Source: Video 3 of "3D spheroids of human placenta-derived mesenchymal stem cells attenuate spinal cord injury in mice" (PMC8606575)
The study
The authors grow human placenta-derived mesenchymal stem cells (HPMSCs) either as flat monolayers (2D) or as hanging-drop spheroids (3D), compare the two in culture, and test them as transplants in mice with spinal cord injury.

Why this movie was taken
It belongs to a culture assay of how HPMSCs affect blood vessel endothelial cells. Human umbilical vein endothelial cells (HUVECs) are cultured with 3D-HPMSCs in an angiogenesis slide, allowing direct contact and exchange of secreted factors. There is one panel, in greyscale transmitted light; no fluorescent marker is apparent. The frames do not label cell types; the large dark round body is probably a 3D-HPMSC spheroid and the small scattered cells probably HUVECs, but this is not stated. There is no 2D-HPMSC or medium-only control in this movie. The printed clock runs from 0h00m to 5h30m over 12 frames, so about 30 min apart if evenly spaced. Scale bar 100 µm.

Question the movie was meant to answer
Do the shape, position and arrangement of the HUVECs change over time in the presence of 3D-HPMSCs, and if so how, when and where?

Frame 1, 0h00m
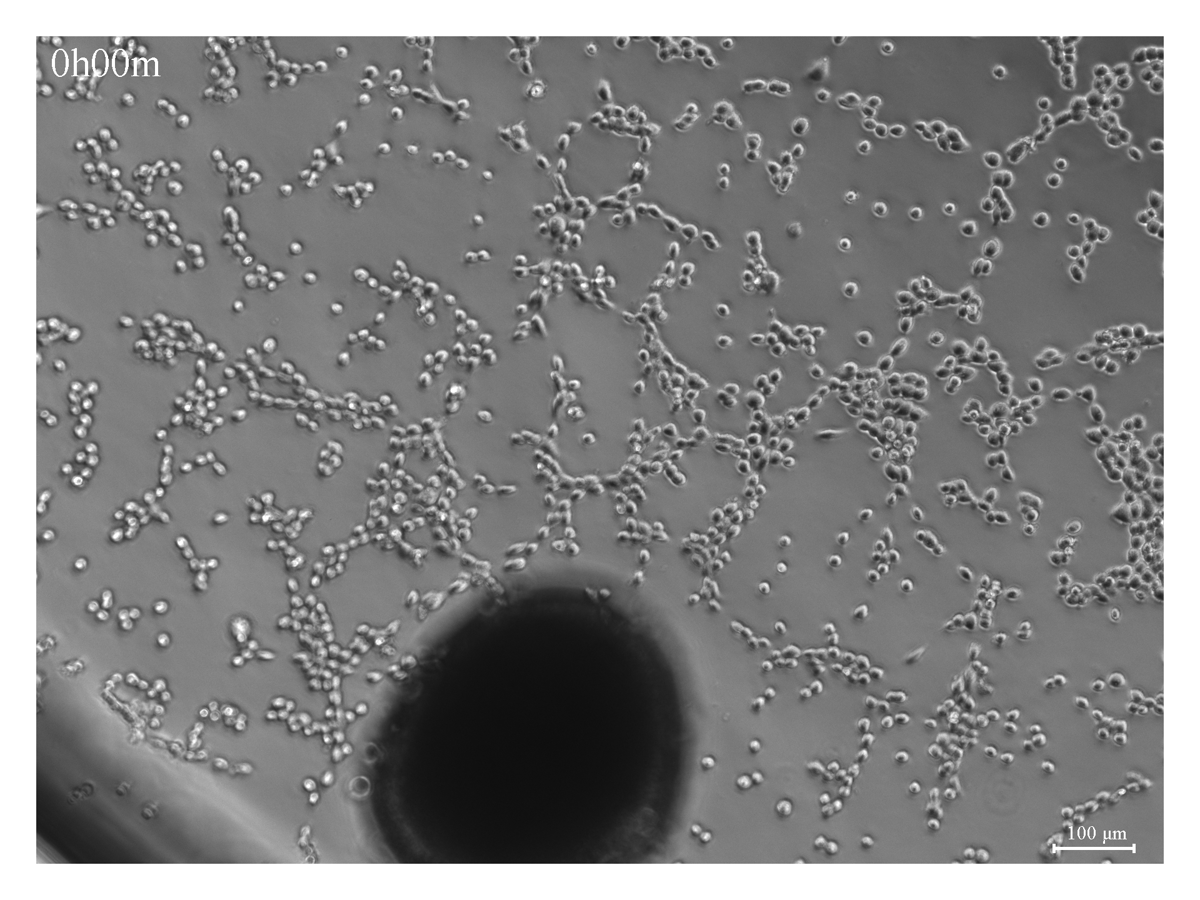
Endothelial cells, probably the HUVECs, share a slide with what is probably a 3D-HPMSC spheroid, a body roughly 400 µm across and thick enough to block the transmitted light. In other work, HUVECs on a soft basement-membrane gel attach, pull on the matrix and on each other, and follow the resulting tension and adhesion cues until they line up as cords around cell-free meshes. VEGF and similar factors promote their survival and migration, and mesenchymal stem cells are known to secrete such factors and can also touch endothelium directly. The assay asks whether the HUVECs change shape and arrangement beside the spheroid, though without a control this movie cannot separate its influence from the gel's own.

At clock zero the HUVECs are at an early stage of assembly. Most are still rounded and phase-bright at their edges, so they have spread little, and many remain single. Others already touch in clumps and short chains, a few cells are spindle-shaped, and some chains curve around open spaces, so assembly has probably begun before the clock started. Several chains reach the spheroid's margin, but comparable clusters lie far from it, so there is no clear sign yet of attraction. The spheroid's edge is smooth, with no obvious outgrowth.

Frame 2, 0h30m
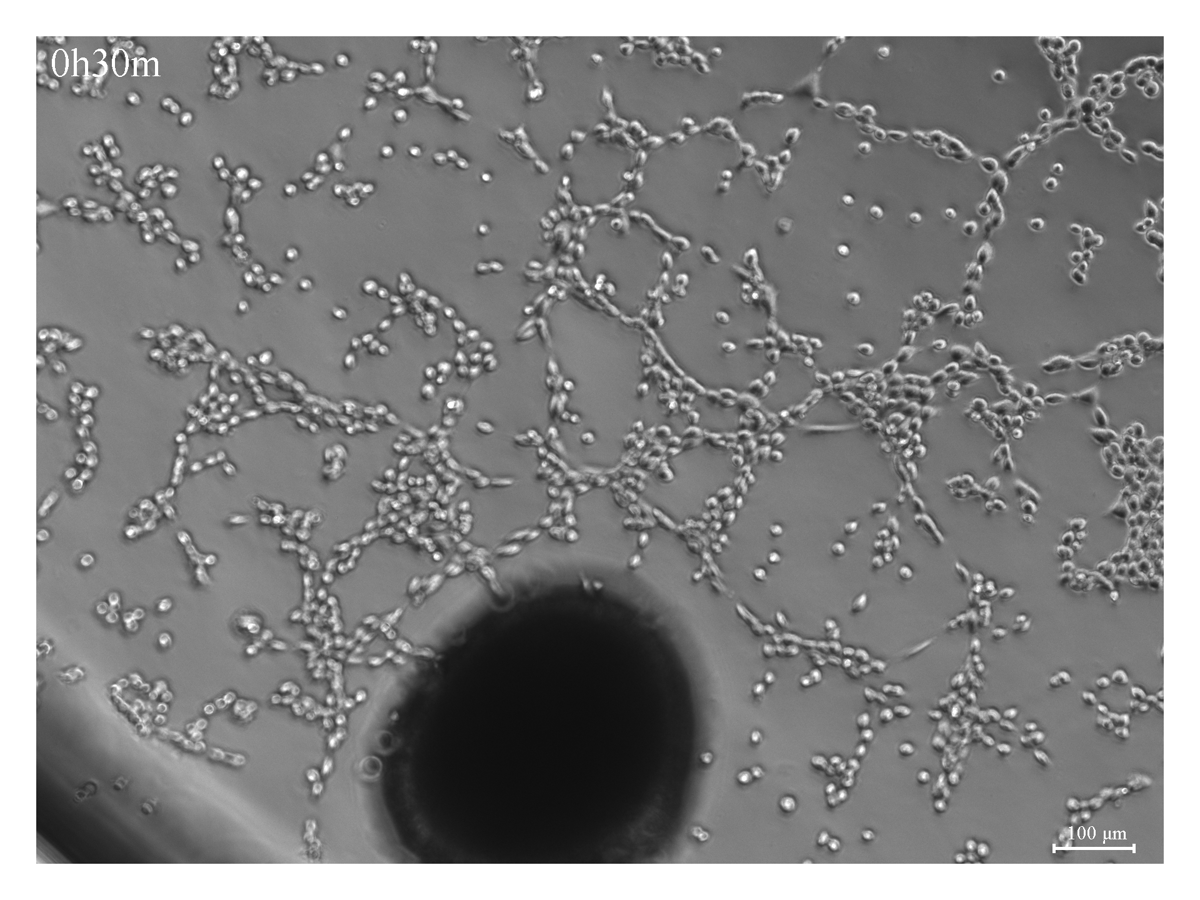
The HUVECs are shifting from loose clumps to a connected network, and they do it by elongating and linking up. Half an hour is too short for division to account for this. Cells within chains have become spindle-shaped and aligned end to end, as expected if actomyosin contraction pulls on neighbours and matrix and the resulting tension guides protrusions across the gaps. Separate fragments above the spheroid have joined into a nearly closed ring around a cell-free space, and clusters along its upper flank now connect into a longer chain.

Isolated cells mostly stay round and barely move, suggesting that contact or nearby traction helps drive elongation, though weak attachment could also explain it.

Beside the spheroid, some HUVECs have lengthened toward its margin, which fits adhesion or a local cue. However, an equally clear cord has formed in the far upper region, so remodelling is not confined to the spheroid's surroundings. The spheroid itself has shifted roughly 15 µm sideways, away from the denser cells on its left, while round cells on its other side moved much less; it is probably still settling or rolling on the gel. It shows no clear outgrowth.

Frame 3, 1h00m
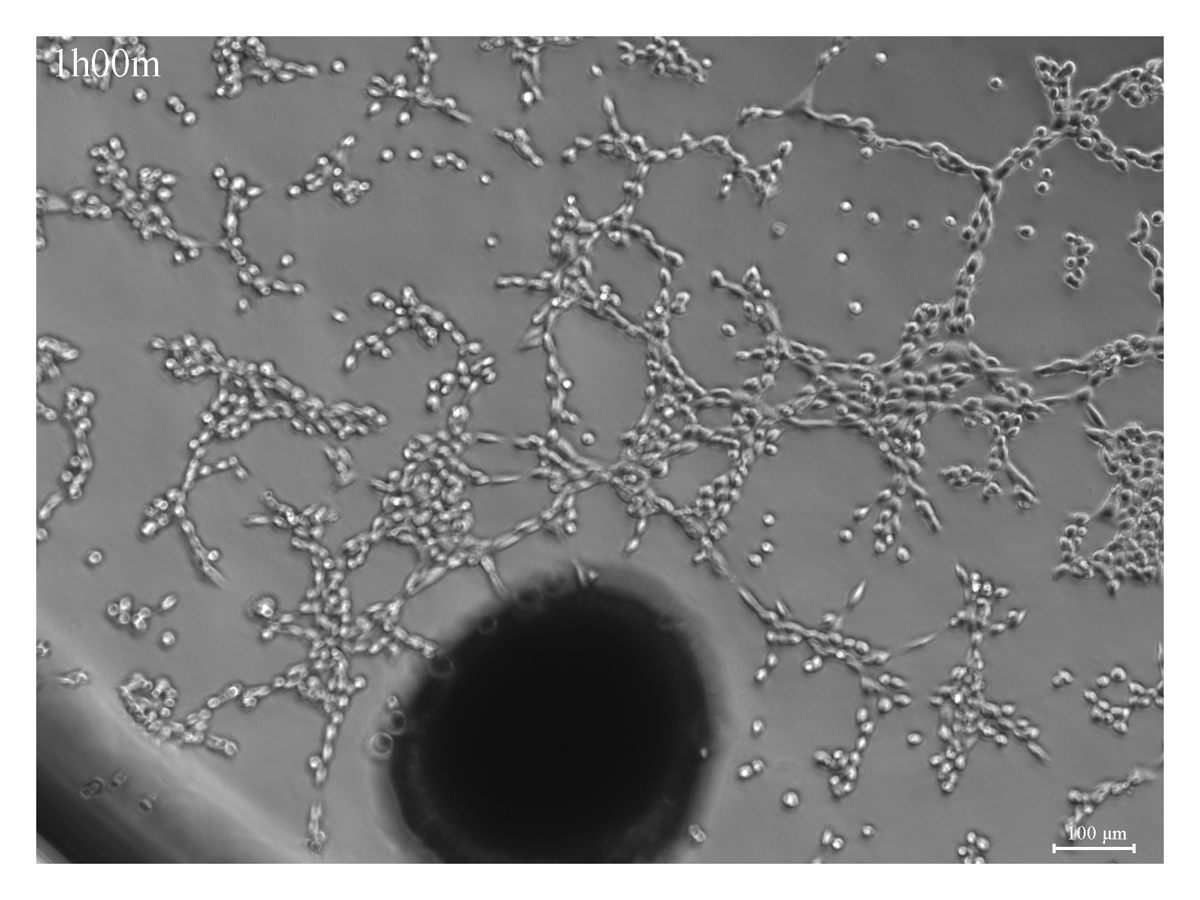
The HUVEC network is now under enough tension to pull together in some places and tear in others. The clump above the spheroid has packed more tightly. On one side, spindle-shaped cells now bridge the gap to the neighbouring junction; on the other, the long chain that joined it has let go, opening a gap beside a small cluster that has been separate since the start. Gain and loss at the same node fit contractile pulling, in which weak contacts break and loaded ones stretch cells into cords. Further away, the central aggregate has merged with nearby chains, and the far upper cord is straighter and smoother.

HUVECs along the spheroid's upper flank now form a more continuous cord, and short, stretched strands run from it toward the spheroid's edge, probably anchored there. The spheroid has shifted by roughly another 15 µm, away from its most heavily populated side, so strand traction alone does not readily explain it; settling, rolling or gel movement could. It shows no clear outgrowth, and most isolated cells remain round.

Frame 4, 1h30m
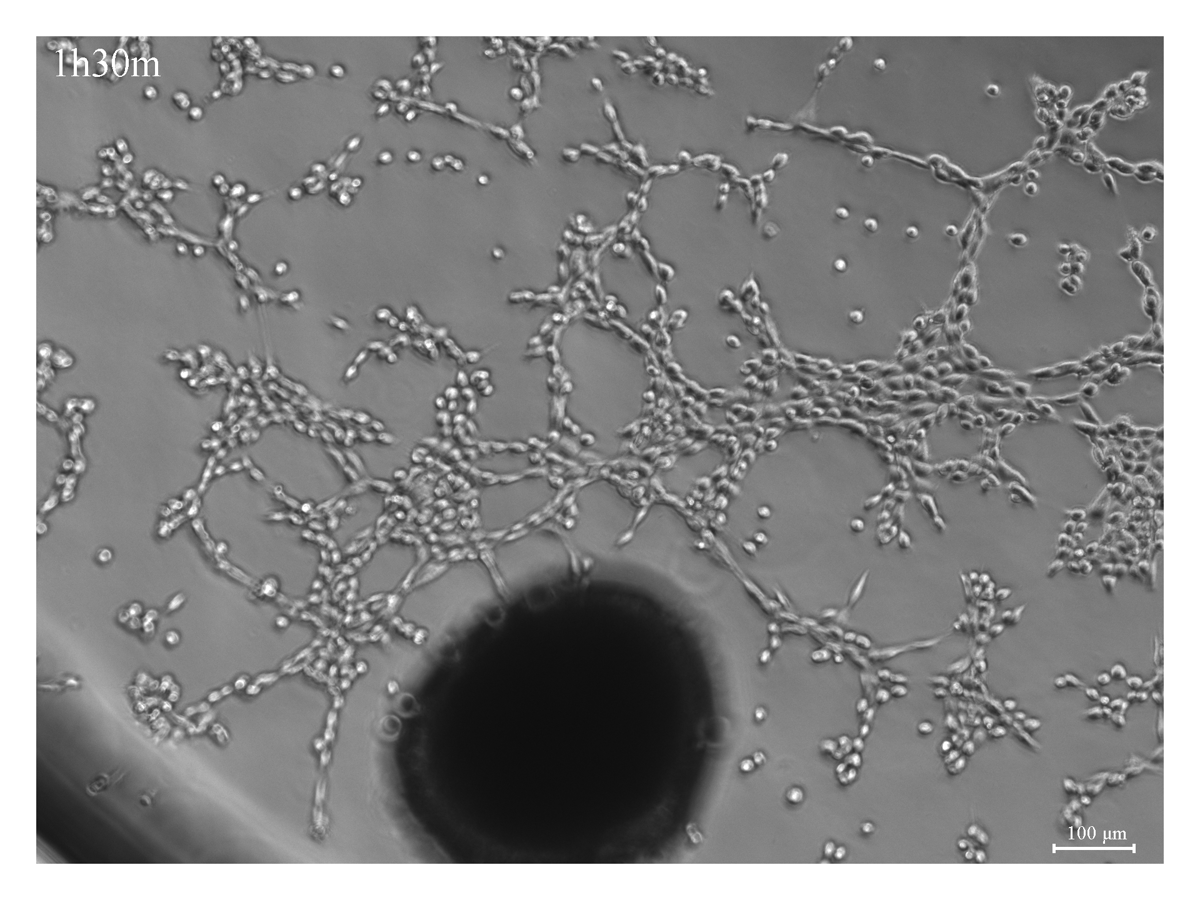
The HUVECs are now mainly repairing and closing the network, with gaps bridged faster than contacts are lost. The small free cluster beside the packed clump has spread into spindle-shaped cells that link the clump to the chain that had let go of it. Further out on that side, a chain end has curved round and met the cells beside the spheroid, enclosing a new mesh. The chain running down past the spheroid has lost its break, and near the top two fragments have become one straight cord. A fine process also spans roughly 80 µm between two clusters, so protrusions probably cross open gel before cell bodies follow. Straightening cords and smoother edges on the large central aggregate fit continuing contraction.

At the spheroid, one strand persists and another now visibly arcs from the cord to its margin. A third chain has drawn back with a blunt, rounded end, so anchorage there is selective or weak. The spheroid has moved only about 10 µm and shows no clear outgrowth. Meshes are closing both near it and far away, and most isolated cells remain round.

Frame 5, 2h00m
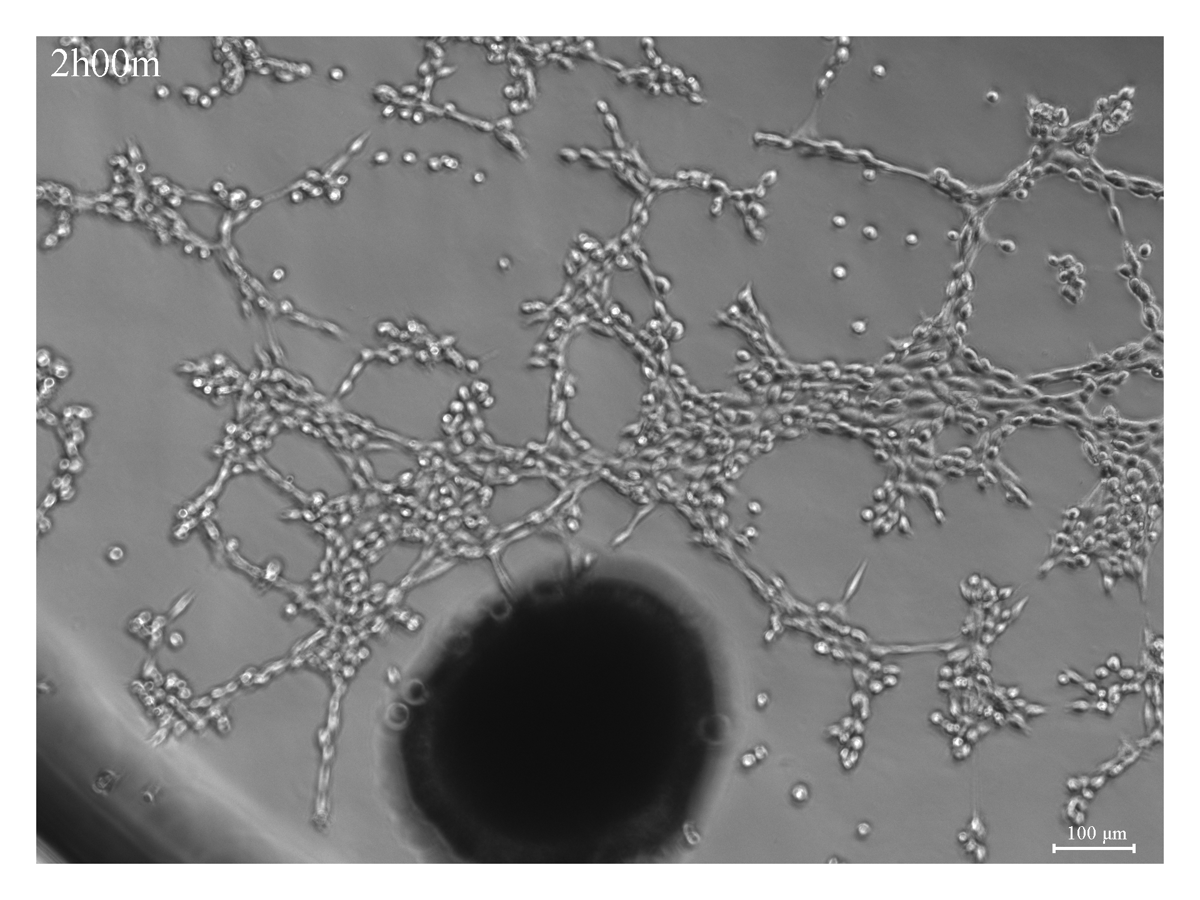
The HUVECs are completing meshes while the smallest ones begin to collapse, so the network is both connecting and coarsening. The fine process seen earlier has been followed by cell bodies: the two clusters it joined are now nearly bridged, supporting the idea that protrusions lead. In the far upper region, a chain end and a spindle-shaped cell have linked to close a large mesh, though the clump inside it remains unattached. One cord there has also extended a tapered process to a nearby round cell, while other isolated cells hardly move, so recruitment may depend on reach.

Just below the central aggregate, a small mesh has shrunk as its borders drew together, as expected if contraction shortens them. Above the spheroid, the arc has joined the left cluster but appears to have parted from the packed clump, which is spreading into its neighbours.

Strands to the spheroid persist without obvious multiplication, and the spheroid shows no clear outgrowth; the most obvious mesh closure is far from it.

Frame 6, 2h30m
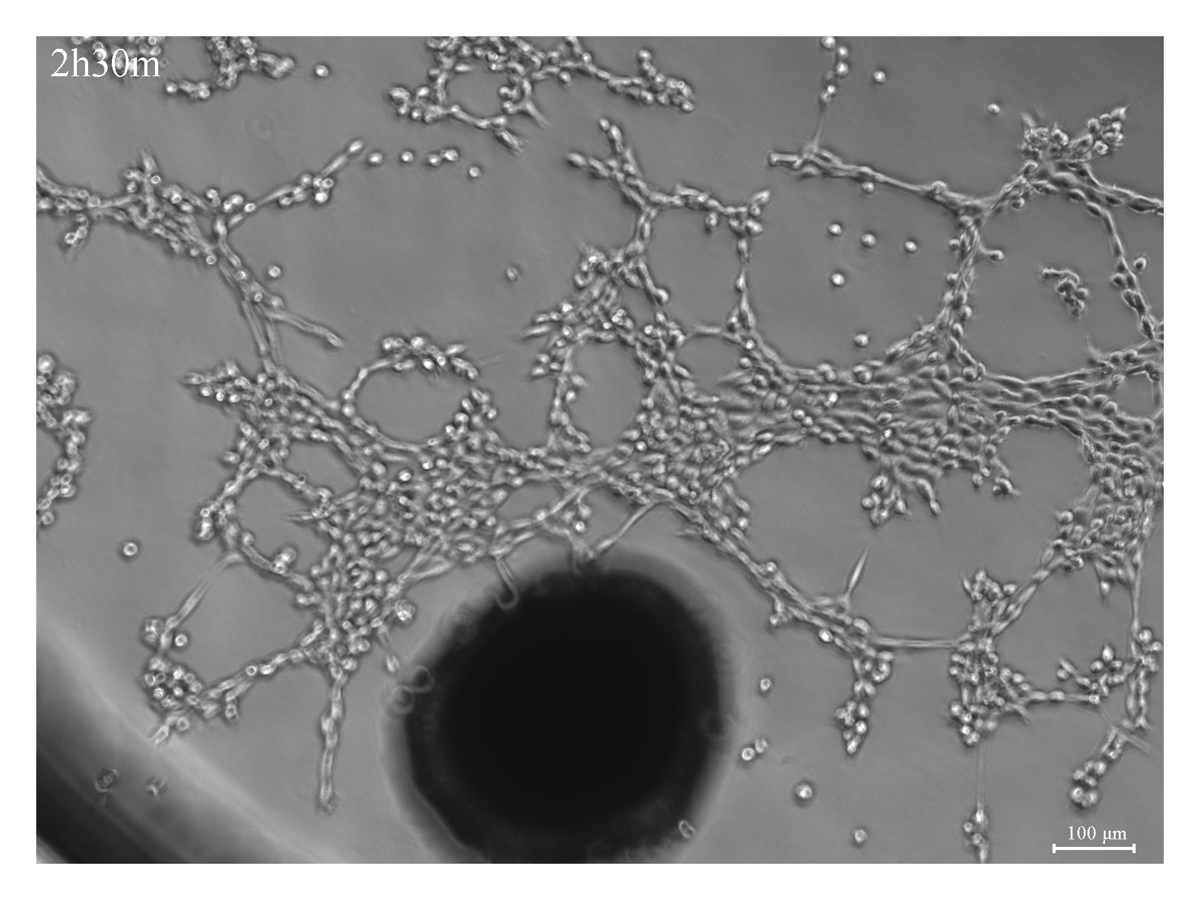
The HUVECs are now in a burst of mesh closure, bridging gaps faster than at any earlier interval, and the area enclosed by cords in view has about doubled. Above the central aggregate, a chain tip and a stubby cluster have joined through a thin, stretched cord, and a short process below it closes a second, smaller mesh. To the right of the spheroid, a clump has linked upward to the large aggregate and sideways to its neighbour, while on the far left a slender process spans another gap. Fine, taut bridges again fit protrusions making contact, then contraction drawing cells into line. The arc that had parted from the packed clump has nearly rejoined it.

At the spheroid, a spindle-shaped cell that pointed freely toward it has lengthened from roughly 70 to 95 µm to reach cells at its margin. New contact here is real but local, whereas most closures lie elsewhere. The spheroid has moved about 15 µm, now toward the network, which fits traction through strands or gel. It shows no clear outgrowth, and isolated cells mostly remain round.

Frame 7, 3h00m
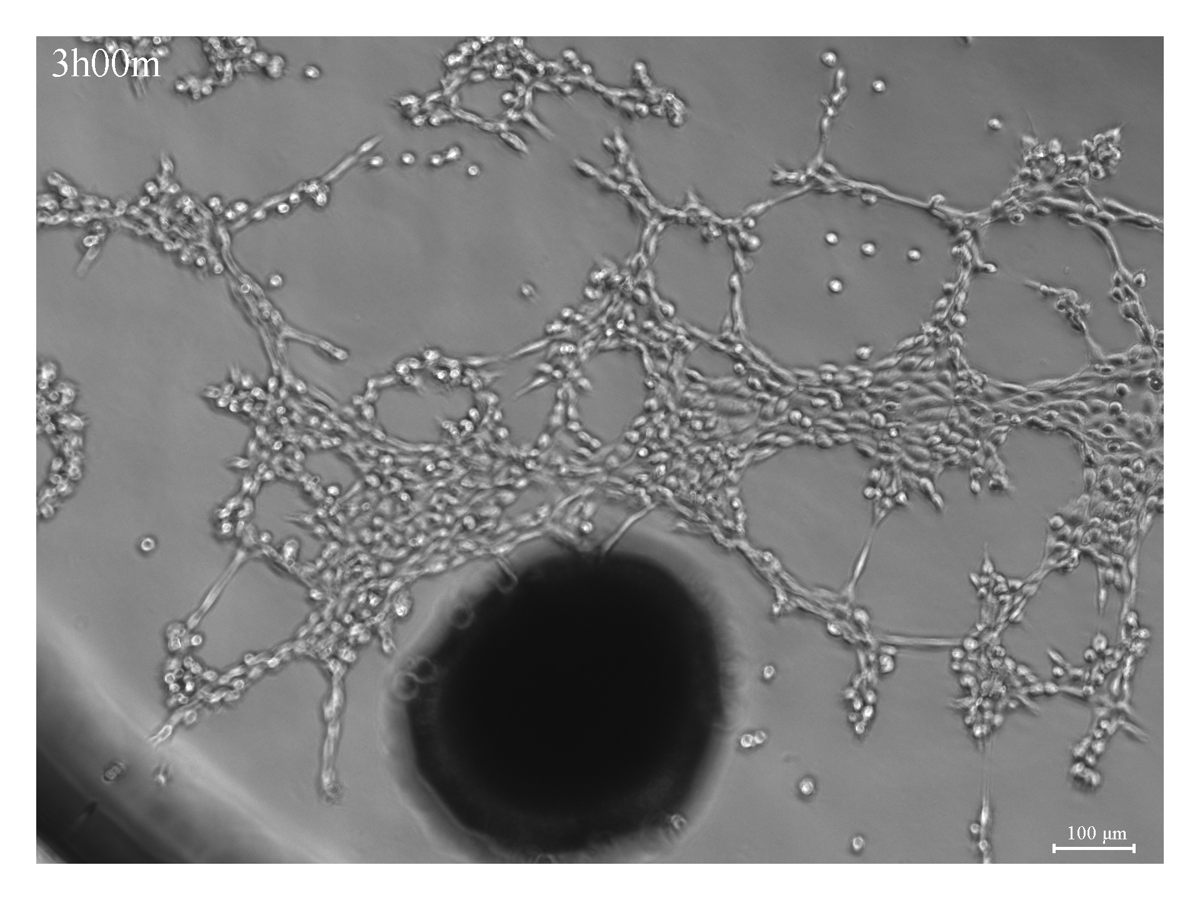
The HUVECs are still closing meshes while the connected network contracts as a whole. The arc above the packed clump has sealed into a ring against it and has joined the central aggregate through a tapered bridge. A free-pointing spindle cell right of the spheroid now spans its gap as a taut cord. In the upper region, a new cord encloses the round, still unspread cells, and the clump long unattached inside its mesh has sent a process to the border. Small meshes near the central aggregate and left of the spheroid are shrinking.

The lower-left network has moved roughly 20 µm inward, and a nearby isolated round cell shifted similarly without elongating, so traction is probably deforming the gel.

At the spheroid, the spindle cell that reached its margin still holds there as a taut strand. On the left flank, a cell lying beside the margin, which a network process had approached, has been drawn back into the network. The spheroid has shifted roughly 20 µm toward the network, which fits pulling through strands or the gel. It shows no clear outgrowth.

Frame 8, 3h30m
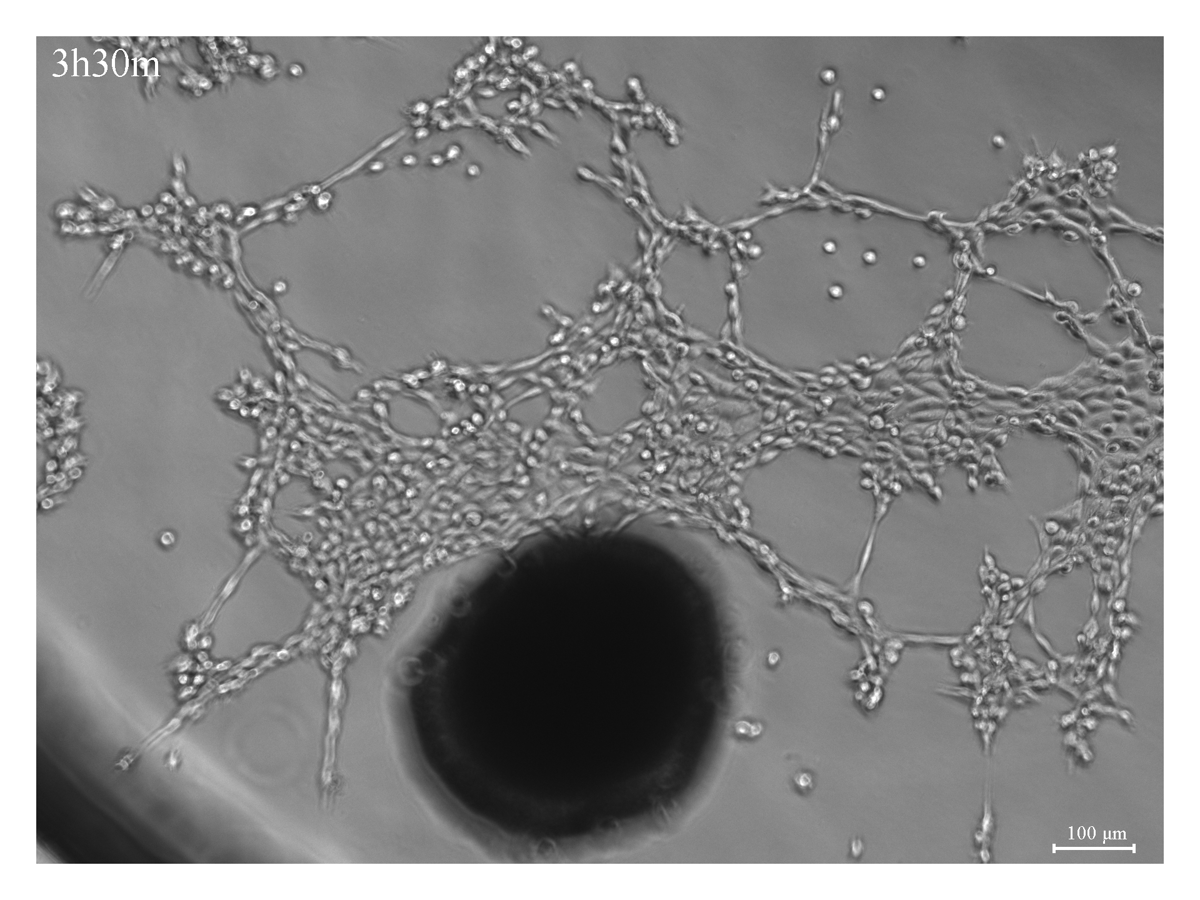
The HUVECs are still closing meshes, but contraction is now the stronger theme, drawing network and spheroid together. In the upper field, a spindle-tipped chain has bridged to the top cluster, whose other side has joined the branch below, so one very large mesh is now enclosed. To the right, the inner clump's process has become a taut cord spanning its mesh. Small meshes above and left of the spheroid have shrunk as their borders converge, and the far-left arm has drawn inward by roughly 20 µm.

The spheroid has moved about 20 µm further toward the network, and its upper strand has shortened until cells nearly abut its margin. Round isolated cells right of the spheroid shift the same way by a smaller distance without spreading, and the far-left one moves inward too. This favours traction carrying the gel, with strand pulling a possible addition, rather than active HUVEC migration toward the spheroid. It shows no clear outgrowth.

